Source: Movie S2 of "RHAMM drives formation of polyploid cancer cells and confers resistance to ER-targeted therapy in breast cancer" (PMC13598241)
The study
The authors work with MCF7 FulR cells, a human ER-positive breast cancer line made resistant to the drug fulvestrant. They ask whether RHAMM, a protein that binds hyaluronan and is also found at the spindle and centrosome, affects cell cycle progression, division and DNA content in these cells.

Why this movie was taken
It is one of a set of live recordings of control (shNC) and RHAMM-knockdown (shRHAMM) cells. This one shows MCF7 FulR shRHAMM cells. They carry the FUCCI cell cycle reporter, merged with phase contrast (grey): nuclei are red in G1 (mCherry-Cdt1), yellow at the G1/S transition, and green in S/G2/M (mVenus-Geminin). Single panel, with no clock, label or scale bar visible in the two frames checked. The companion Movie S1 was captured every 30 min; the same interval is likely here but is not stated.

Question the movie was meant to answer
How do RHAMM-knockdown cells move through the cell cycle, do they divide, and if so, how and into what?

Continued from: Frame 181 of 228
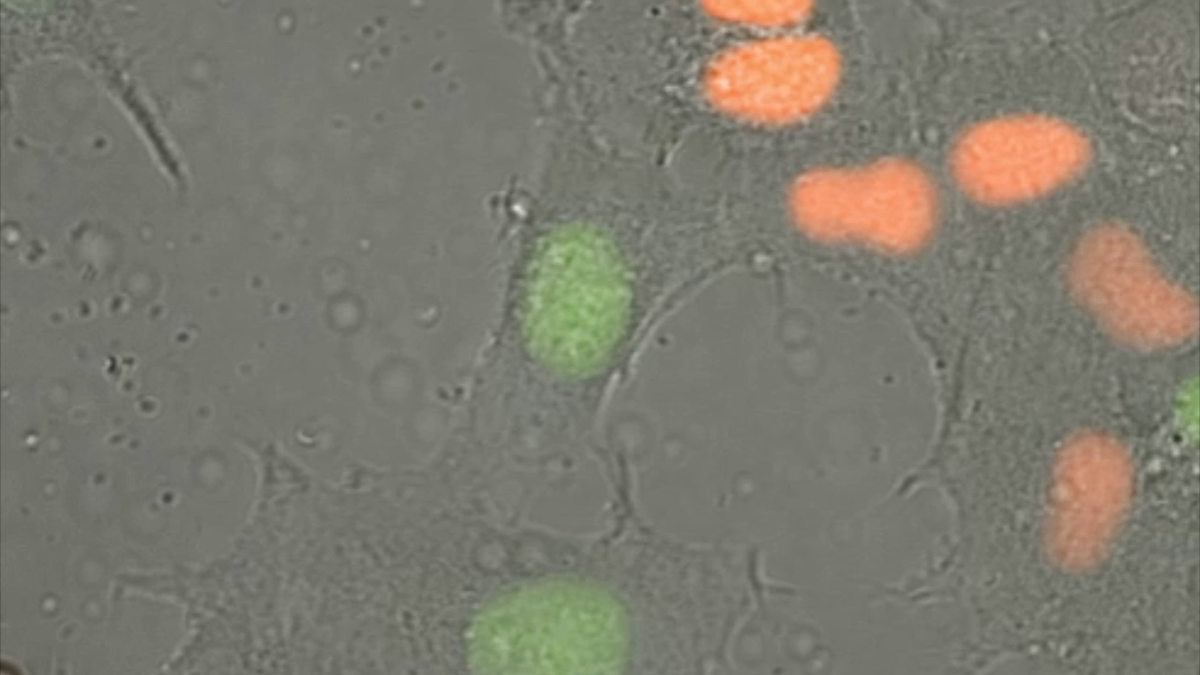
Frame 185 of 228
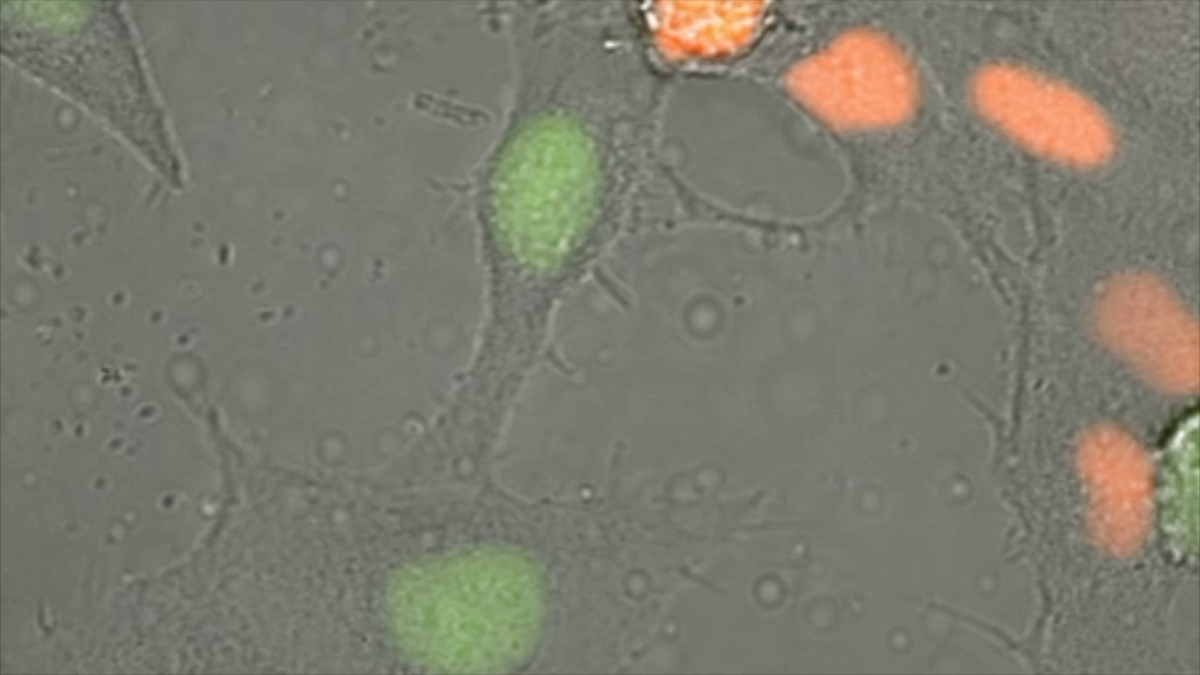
A Geminin-positive cell at the right edge is probably entering mitosis. It now has a curved, refractile border with Geminin reaching close to it, as expected when a cell rounds up and its nuclear envelope breaks down. Most of it is out of view, so a shrinking, dying cell is not excluded.

The uppermost Cdt1-positive cell also becomes compact and refractile, but without Geminin this does not fit mitosis; it is probably detaching or perhaps starting to die.

The migrating daughter stays in S/G2 while it narrows and moves up, keeping a stretched bridge to the broad Geminin-positive cell below. Gaps open as the neighbours pull back, leaving thin retraction fibres.

The dumbbell-shaped nucleus is now a compact teardrop, still in G1, if it is the same one. Such reversibility favours cytoskeletal bending or rotation over a fixed defect. All this appears in one new image, so its speed is unknown.

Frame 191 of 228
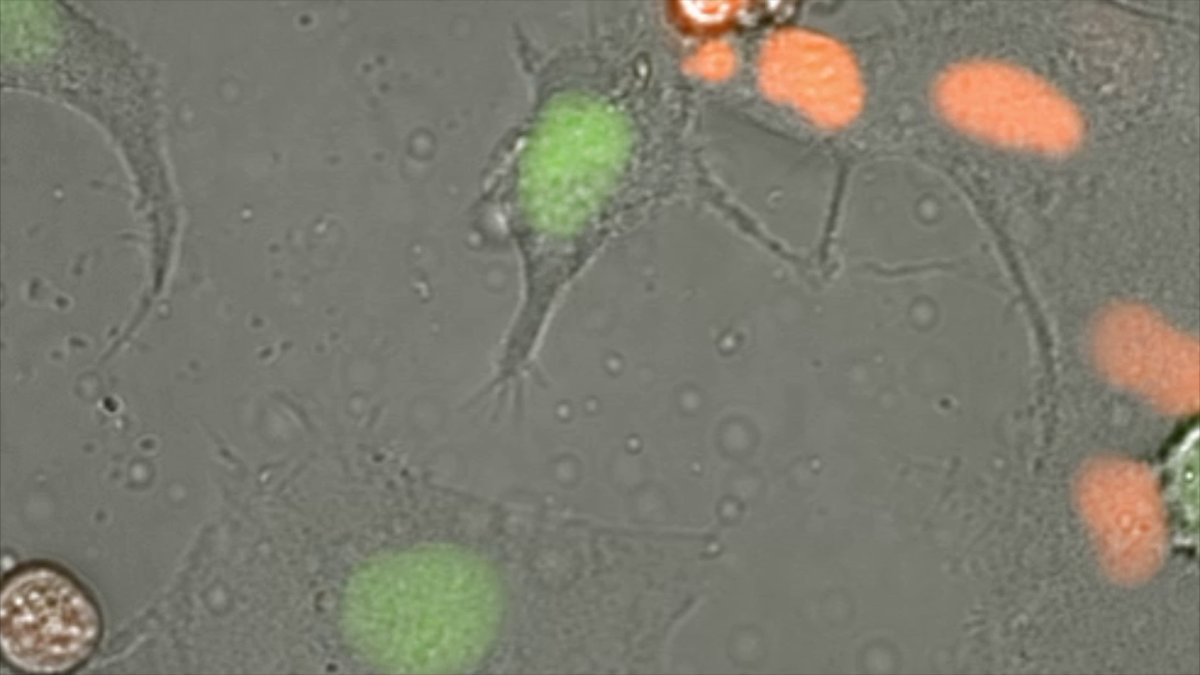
The migrating RHAMM-depleted daughter breaks its bridge to the broad cell below: its process now ends freely in a tapered tail with fine retraction fibres, and the broad cell's margin has pulled back. Contraction probably overcame that contact. The daughter's Geminin is brighter, which fits continued accumulation in S/G2, although a more compact, thicker nucleus would also look brighter. Its nucleus is intact, so it is not in mitosis.

The uppermost Cdt1-positive cell has become darker, more refractile and irregular, which makes death more likely than simple detachment. A small, separate Cdt1-positive body now lies between it and the former teardrop nucleus, now oval. It could be a fragment of the dying nucleus or a lobe pinched from its neighbour; if the latter, my "reversible bending" reading was too benign.

A round, granular cell without clear Geminin appears beside the broad cell, probably detached or dying rather than mitotic. The edge cell stays refractile with Geminin but shows no division, so mitosis remains unconfirmed.

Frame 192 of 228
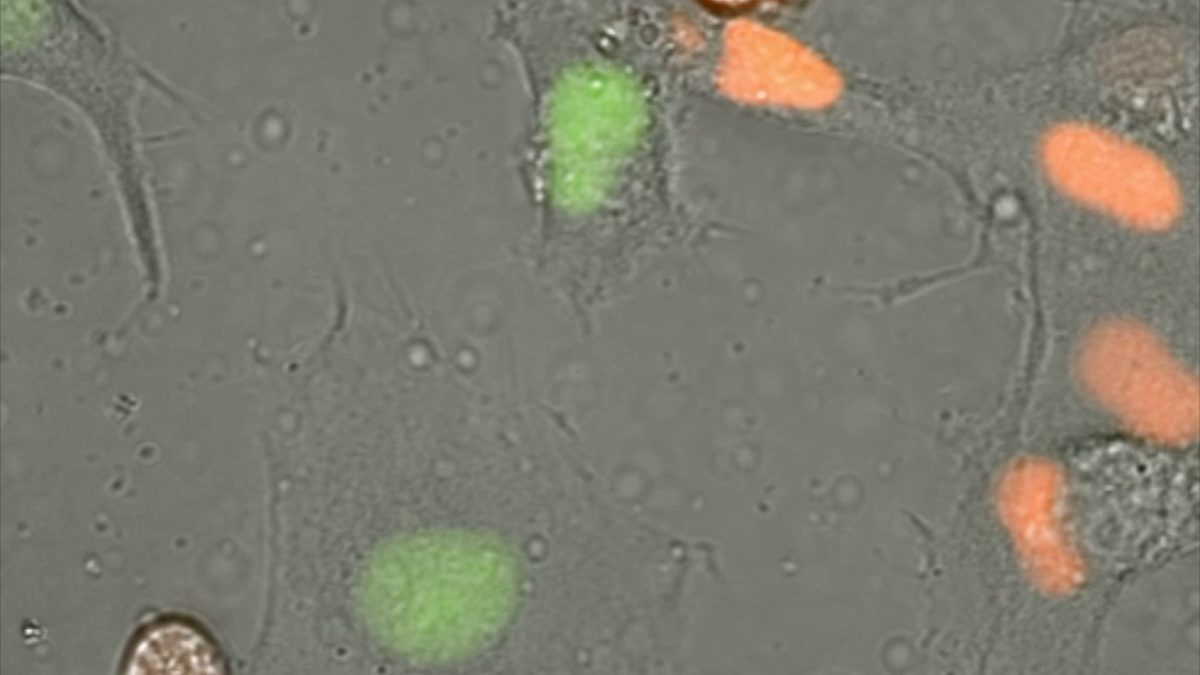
The Geminin-positive cell at the edge has probably finished or is finishing mitosis. A granular, domed cell without Geminin now occupies its place, less refractile and seemingly starting to flatten. Geminin loss with re-spreading fits APC/C activation at anaphase, but no division is visible. A sister could lie beyond the edge, and a dying cell or one exiting mitosis undivided is not excluded.

The adjoining Cdt1-positive nucleus is now crescent-shaped, curving around this cell while staying in G1. Its neighbour is probably pressing on it, which supports crowding as a cause of indented nuclei here.

The migrating daughter withdraws its tapered tail and spreads a thin, ruffled margin, still in S/G2 with an intact nucleus that is now waisted. The branched strand that joined it to the Cdt1-positive cells has parted, leaving a free-ended process on their side. The small Cdt1-positive body is fainter and ragged, favouring a fragment of the dying cell over a stable lobe.

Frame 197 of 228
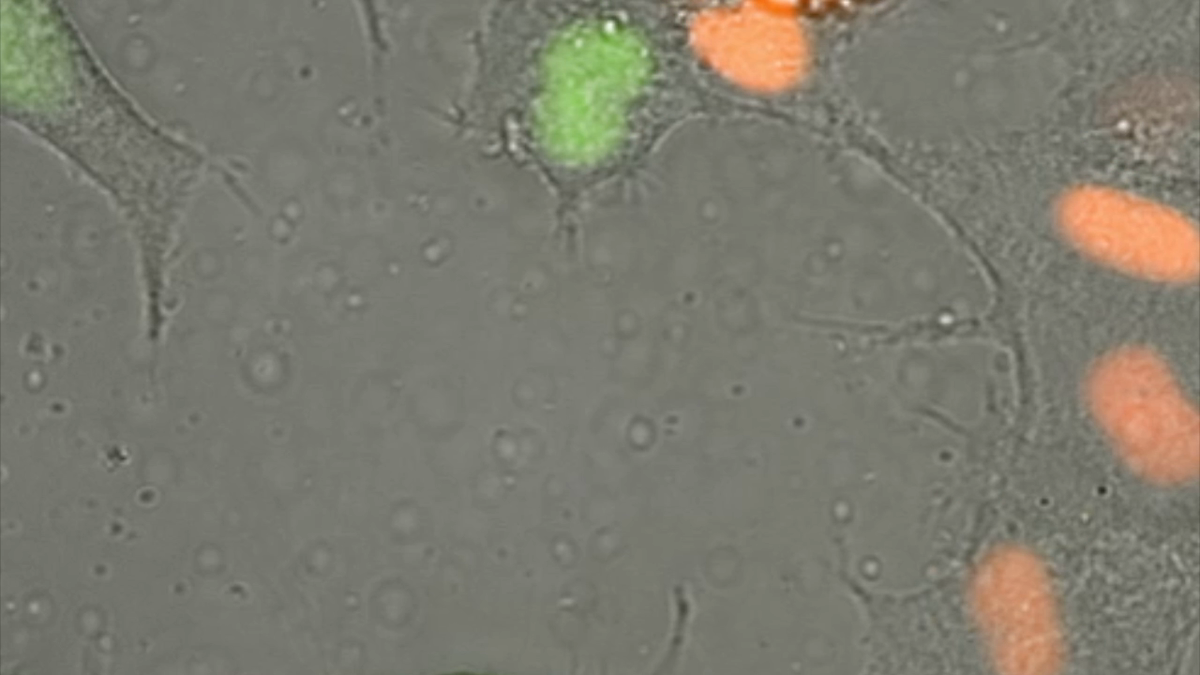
The broad Geminin-positive cell, in S/G2 ever since it came into view, has probably entered mitosis. Its flat sheet and large nucleus are gone in one new image, leaving bare substrate and a thin remnant process, while a dark, curved, faintly Geminin-positive rim appears where the cell meets the field's edge. Rapid rounding with Geminin retained fits mitotic entry. Nearly all of the cell is out of view, however, so detachment or death remains possible, and no division can be judged.

The granular, Geminin-negative cell has spread thin, strengthening mitotic exit over death, though it shows no Cdt1 yet and its daughters cannot be counted. As it flattens, the neighbouring crescent-shaped G1 nucleus relaxes to an oval, which supports external pressure as the cause of that indentation.

The migrating daughter stays in S/G2 with its waisted nucleus intact. It gathers against the Cdt1-positive cell, keeping only a short tail and fine spikes. The small Cdt1-positive body is no longer visible, so its origin stays unresolved.

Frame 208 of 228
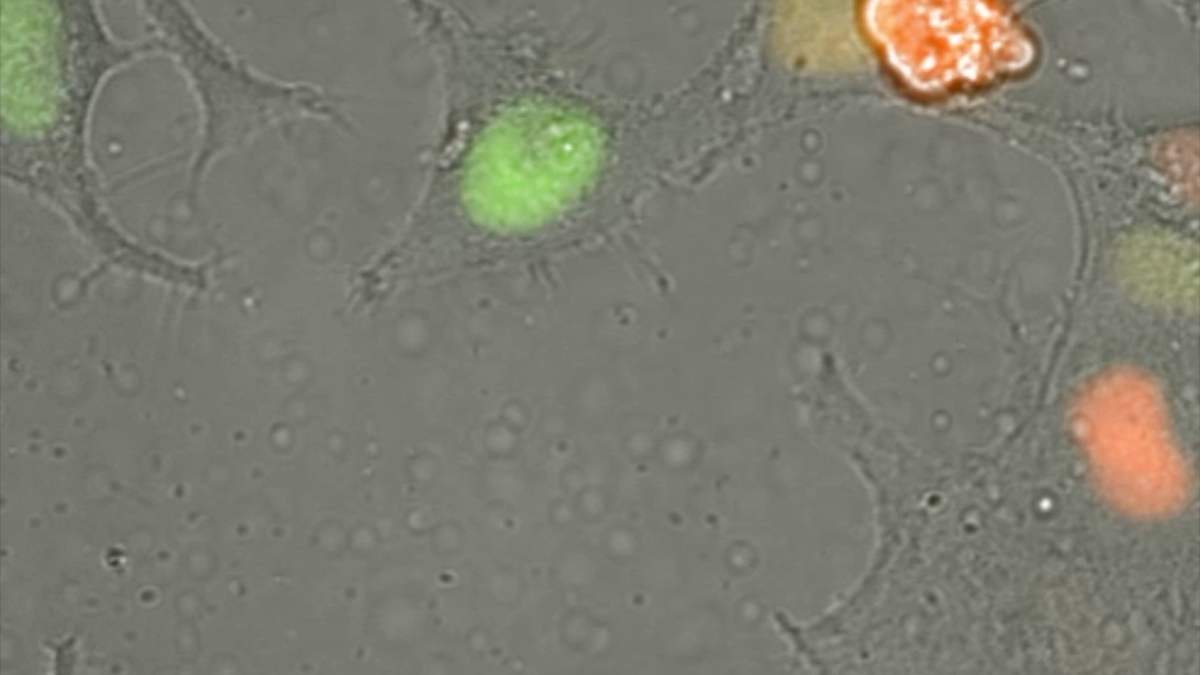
Two RHAMM-depleted G1 cells cross into S phase almost together: the one beside the dying cell and the upper one of the right-hand group. Both nuclei lose strong Cdt1 over about three new images, passing through a mixed signal to a dim one with Geminin appearing, as expected when SCF-Skp2 clears Cdt1 while APC/C-Cdh1 shuts off. By position they are probably the two daughters of the second-latest division, which would explain the synchrony and put their G1 at about 13 h if distinct images are 30 min apart. The indented nucleus below keeps strong Cdt1 and stays in G1, so timing differs between neighbours.

The uppermost Cdt1-positive cell is now shrunken, refractile and blebbed, making death, probably apoptotic, the best reading.

The flattened granular cell begins to show very faint Cdt1, supporting mitotic exit into G1. A separate cell at the group's outer edge carries a brighter, rising Cdt1 signal and is also in early G1. The migrating daughter re-spreads, still in S/G2, and its waisted nucleus becomes oval, so that waist was reversible. The broad cell's suspected mitosis remains unresolved out of view.

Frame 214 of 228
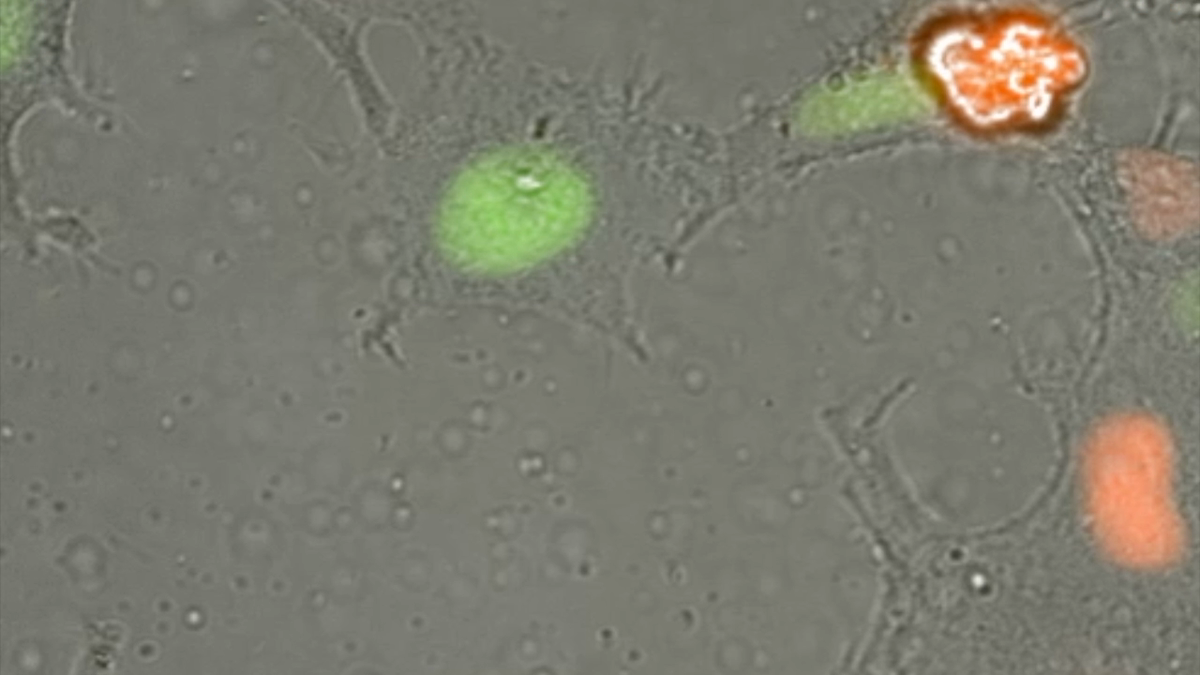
Both G1/S crossings reported in my last note are now confirmed: the nucleus beside the dying cell and the upper one of the right-hand group go from a mixed signal to Geminin with little or no Cdt1 left. SCF-Skp2 has probably finished clearing Cdt1 while APC/C-Cdh1 stays off. They switch within the same single new image, so they remain closely synchronous, which still suits sisters without proving it. The first nucleus also lengthens as its cell draws out; the second is mostly out of view.

The separate cell between the dying cell and the second entrant gains modest Cdt1 alone in an intact nucleus, so it is advancing through early G1; its own division was not in view. The flattened granular cell lies lower, beyond the indented nucleus, and its Cdt1 is still barely detectable. That fits recent mitotic exit, but not how it divided. The indented nucleus keeps strong Cdt1, so it remains in G1.

The dying cell blebs more coarsely yet retains bright Cdt1, so it has not fully lysed. The migrating daughter spreads further, with a rounded, intact Geminin-positive nucleus, and shows no mitotic rounding.

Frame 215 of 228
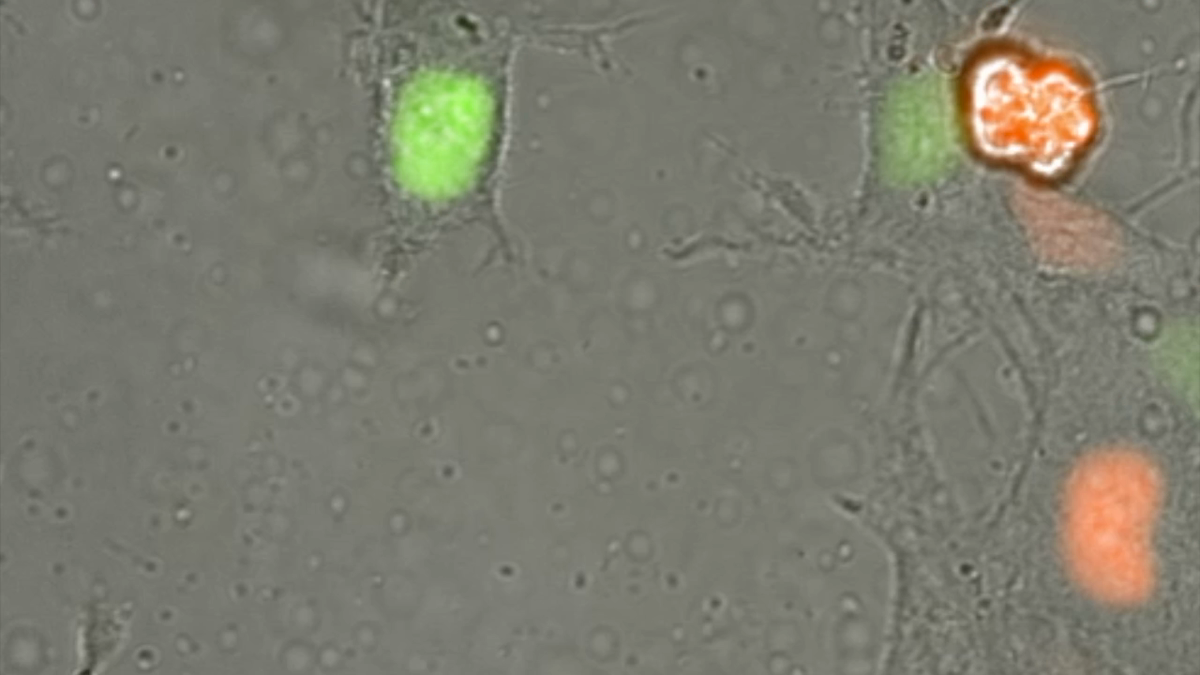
The migrating RHAMM-depleted daughter contracts and breaks its broad contact with the cell beside the dying one. Its thin sheet has become a narrow, bright-edged body with two short, branched tails, leaving bare substrate between the cells, while its neighbour keeps a free-ended process on the other side of the gap. Actomyosin contraction with adhesion release probably drives this. The daughter's nucleus becomes narrower, brighter and more mottled, but Geminin stays confined to it, so the cell is still in S/G2. Nuclear compaction can explain much of the brightening; the mottling could also be early chromatin condensation before mitosis, which one new image cannot settle.

The neighbour's nucleus, recently stretched, is now shorter and rounder with Geminin alone. This suggests its elongation came from tension, now released, while S phase continues.

The dying cell still retains Cdt1. The modestly Cdt1-positive nucleus below it becomes angular, perhaps squeezed by neighbours, and along with the strongly Cdt1-positive, indented nucleus stays in G1.

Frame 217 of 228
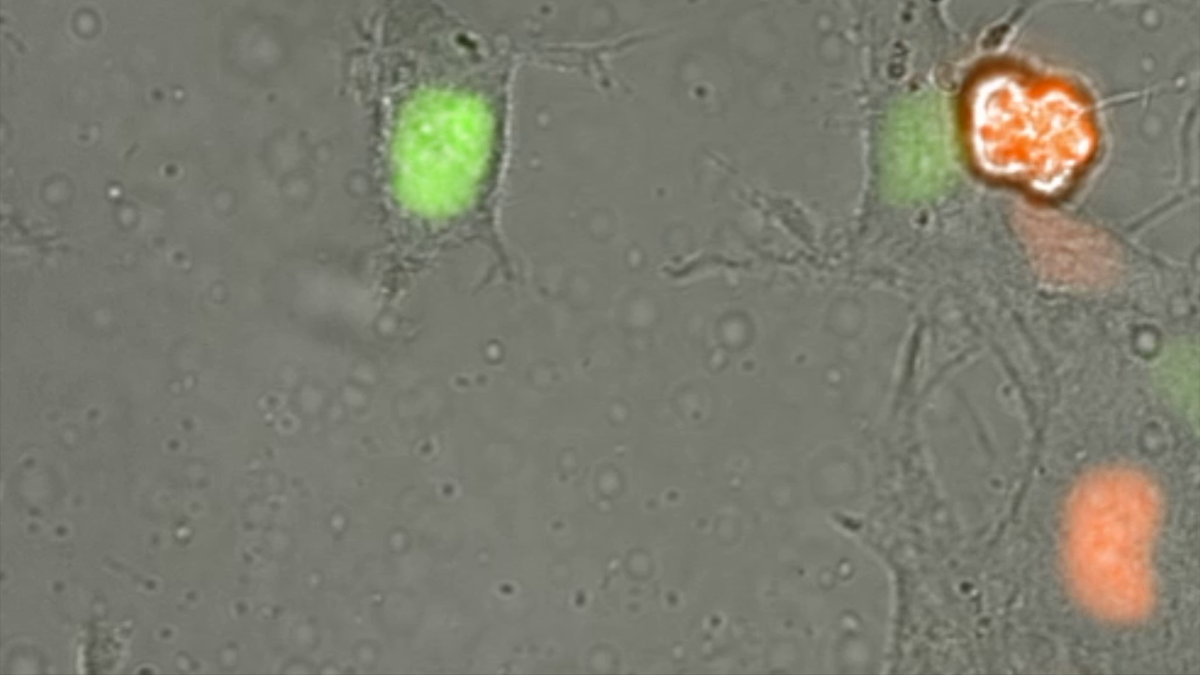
No RHAMM-depleted cell visibly changes here. Cells, nuclei and the debris around them shift together while keeping the same shapes and spacing, so this is the view drifting over a repeated image, not migration, and it adds no biological time.

The open questions therefore stand. The migrating daughter keeps Geminin confined to an intact, mottled nucleus and has not rounded, so it is still in S/G2; whether that mottling is early chromatin condensation is no nearer an answer. The unchanged blebs and Cdt1 of the dying cell cannot be read as stability either.

This drift is confined to the last part of the movie and builds up slowly, so cells recently lost at the field's edge may have left with the moving view. The migrating daughter's earlier climb away from the broad cell came when drift was still slight, and its loss of contacts, tail retraction and re-spreading relative to neighbours remain good evidence of motility.

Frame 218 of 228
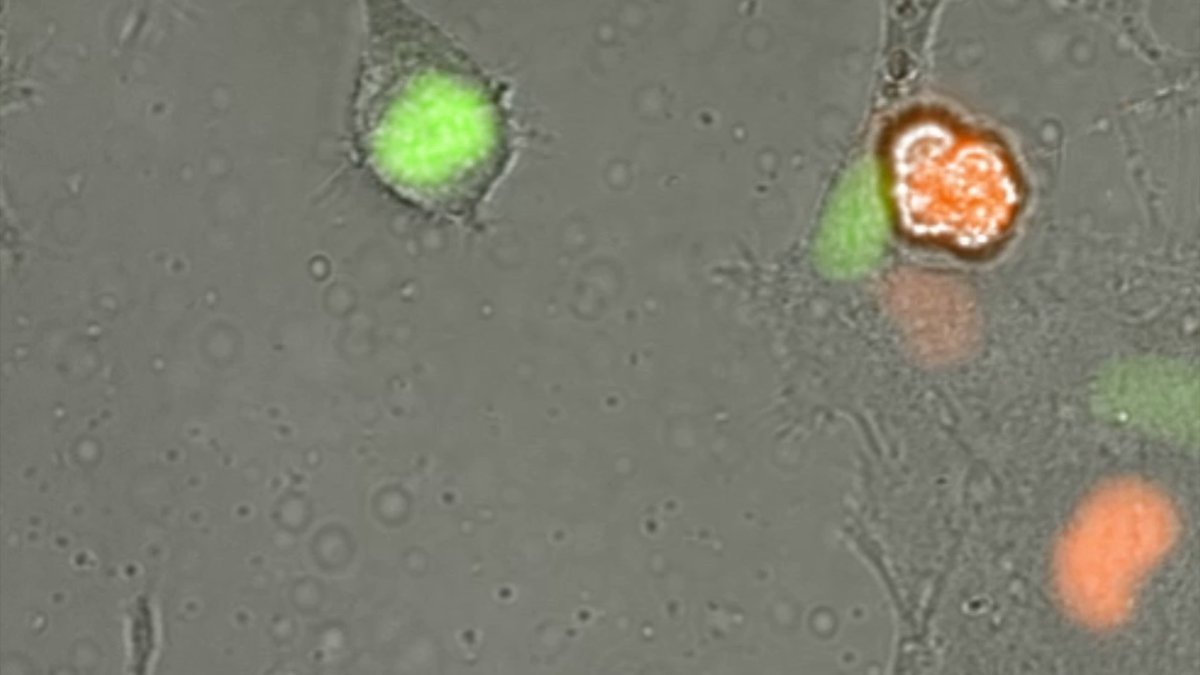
The RHAMM-depleted migrating daughter is re-polarising: it has withdrawn both lower tails and now tapers into one thick process at its upper end, with only fine spikes on the opposite side. Its body is more compact and its nucleus rounder, but Geminin stays within a smooth nuclear outline, so it is still in S/G2. The compaction could be the start of mitotic rounding, though this cell has contracted and re-spread before.

The neighbour that switched to S phase now shows stronger Geminin, as expected while APC/C-Cdh1 stays off, though its narrower nucleus may concentrate the signal. That nucleus is drawn out again beside the dying cell, and the mixed signal at their border is probably overlap rather than a G1/S state. The modestly Cdt1-positive nucleus below loses its angular shape and remains in G1.

These two nuclei and the dying cell shift together relative to the strongly Cdt1-positive nucleus, so drift alone cannot explain it. Spread cytoplasm now fills much of the gap below them. The dying cell remains blebbed and Cdt1-positive, still uncleared.

